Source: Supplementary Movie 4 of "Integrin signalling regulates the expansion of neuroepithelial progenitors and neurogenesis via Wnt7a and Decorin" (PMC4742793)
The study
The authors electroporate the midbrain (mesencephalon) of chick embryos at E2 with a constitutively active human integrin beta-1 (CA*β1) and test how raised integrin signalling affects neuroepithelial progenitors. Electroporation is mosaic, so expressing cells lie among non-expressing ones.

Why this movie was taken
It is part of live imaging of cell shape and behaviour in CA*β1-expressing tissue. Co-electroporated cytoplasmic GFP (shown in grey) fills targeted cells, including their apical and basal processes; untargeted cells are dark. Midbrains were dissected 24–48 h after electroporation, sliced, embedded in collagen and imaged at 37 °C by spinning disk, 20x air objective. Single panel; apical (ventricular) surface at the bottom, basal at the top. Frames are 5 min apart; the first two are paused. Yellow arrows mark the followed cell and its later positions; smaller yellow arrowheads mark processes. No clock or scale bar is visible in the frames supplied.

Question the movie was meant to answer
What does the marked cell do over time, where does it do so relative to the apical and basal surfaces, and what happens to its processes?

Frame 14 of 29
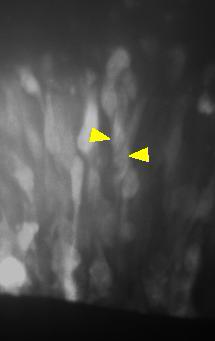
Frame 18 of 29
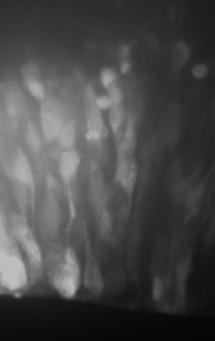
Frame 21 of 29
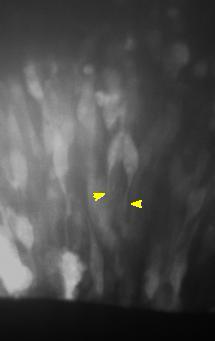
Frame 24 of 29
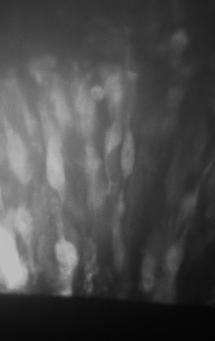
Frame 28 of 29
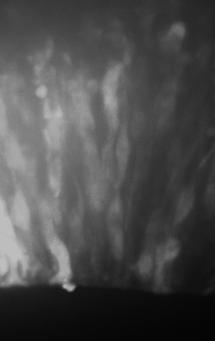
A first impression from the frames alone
Both non-apical daughters send a process toward the ventricle, although no apical process could be assigned to the mother or to them for over an hour. Frames: no process can be assigned in frames 1-18; two apically directed tapers are then visible and marked in frames 19-25. Knowledge: a single inherited apical process would most simply pass to one daughter. Inference: at least one process may be newly made, so apicobasal direction might be read from neighbours or matrix without the cell body touching the ventricle. Refilling of a thin, dim inherited or split process is a serious alternative.

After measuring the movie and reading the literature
Two daughters' ventricle-pointing tails: published, but origin unresolved
After one cell divides far from the ventricle, two marked cells show thin tails pointing toward it, as the paper already reports; but a similar thread is visible about 25 minutes earlier on an overlapping body that may be a daughter or a third cell, so the movie cannot show that the tails are newly made.

The evidence is one division, two marked cells, one movie. The decisive tests (membrane label, photoconversion, 3D stacks, junction and centrosome markers) cannot be run on these files, so whether the processes are new or inherited is untested.

A GFP-filled cell rounds up far from the ventricle and divides. About an hour later 2 of 2 marked cells show a thin tail toward the ventricle, persisting over many frames without saturation or large drift. Neither tail was followed to the ventricle. This is already the paper's own statement in the Results, Fig. 3a and the movie legend.

The first reader's premise of no assignable process until frame 19 is only partly right. Below the lower body in frames 10-13 I too find no thread. But in frames 14-17 a tapered body carries an apically directed thread, followed without a gap to y 243-260, about 45-60 pixels short of the ventricle. This is 25 minutes before the first arrow in the movie. The ridge filter is weak: this thread ranks only at the 52nd-88th percentile of random paths, and the authors' marked right process at the 15th-48th in frames 19-24. The claim therefore rests on visual tracing supported by the filter.

Ownership is unclear. Three blobs overlap at frame 13. The movie's arrows at frames 14 and 16 sit above the tapered body, yet Fig. 3a at 0:50 appears to point at its lower taper as the daughter (by eye). If it is the daughter, the process-free gap after cleavage shrinks to roughly 35 minutes; if a third cell, one late process may be its own. Blobs are not proof of cells.

A retained connection is plausible, not shown. Supplementary Fig. 5A presents one sub-apical mitotic cell with apical and basal attachment, and the Discussion likens these cells to progenitors that keep apical contact. Supplementary Fig. 4 and Fig. 2 show normal end-feet numbers and more sub-apical mitoses but no process dynamics. In Movie 3 a basal fibre seems to vanish at rounding and return, but the measured ranges overlap and real retraction fits equally. Human neuroepithelial cells do retract and regrow basal processes, and apical endfoot regeneration in early mouse cells is reviewed, so regrowth remains possible.

Movie 5's single sub-apical division is too noisy to test the finding; Movies 1-3 follow apical divisions. Nothing tests a neighbour or matrix cue.

Conclusion: the observation is published. For this one division, a retained or mis-assigned process is about as likely as not (0.5). What remains new is only a caution on timing and cell identity.

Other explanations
1. Third-cell mis-assignment of at least one late process (about 0.35; overlaps with the best explanation). For: three blobs at frame 13, two prominent side-by-side bodies in frames 21-22; movie arrows at frame 16 sit above the tapered body whereas Fig. 3a at the same 0:50 appears to point at its lower taper (figure position by eye). Against: authors had z-stacks; blobs also come from processes and other cells, so blob counts do not prove cell counts. Untested.
2. Re-extension by one daughter, the other inheriting (about 0.28). For: the left taper has no clear precursor; none found in frames 10-13. Against: tip advance from a bare soma not seen. Untested.
3. New processes in both daughters (about 0.17). For: text and legend say so; no thread in frames 10-13. Against: the thread at frames 14-17 shortens the process-free gap, if it belongs to a daughter, from about 60 to about 35 min after cleavage, but does not exclude new growth.
4. Apicobasal direction read from neighbours or matrix (about 0.05): no cue was perturbed and no contact marker exists; crowding along the tissue axis would align any process.
5. Pure focus or display artefact (about 0.05): tapers persist through many frames.

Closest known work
NEAREST: the source itself, PMC4742793 (opened): same cells, same event, reported as re-extension. Left as new: only a caution (earlier thread, ambiguous identity), not a biological finding.
PMC7892903 (opened): review citing Fujita et al. 2020: early mouse NE daughters detached during division regenerate apical endfeet. Same apical regrowth idea; mouse cortex. Primary paper not opened.
PMC5290330 (opened): human NE cells retract the BASAL process at mitosis and both daughters regrow one. Opposite end, apical mitosis.
PMC5356445 (opened): two zebrafish telencephalic non-apical progenitors, one keeping and one losing apical attachment before mitosis; daughters became neurons.
PMC4725208 (opened): chick pallium non-surface mitoses; daughters' apical regrowth not found in the passages read.
PMC11479994 (opened): review of process inheritance.

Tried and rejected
Ridge score as proof either way: weakly specific (random-start medians 1.9-11); it does not rank even the authors' marked right process above chance in frames 19-24, so its failure in frames 10-13 is not proof of absence and its success in 14-17 is only support. Growth speed from arrowheads: rejected, they are annotations and the apical edge moves from about y 305 to 295. Crescent below the mother as her apical process: unproven, it becomes a separate body. Movie 3 as a quantitative control: rejected, ranges overlap. Movie 5 as replicate: too noisy. Movies 1-2: apical divisions only. Searches did not return the Fujita or Pilz primary papers.

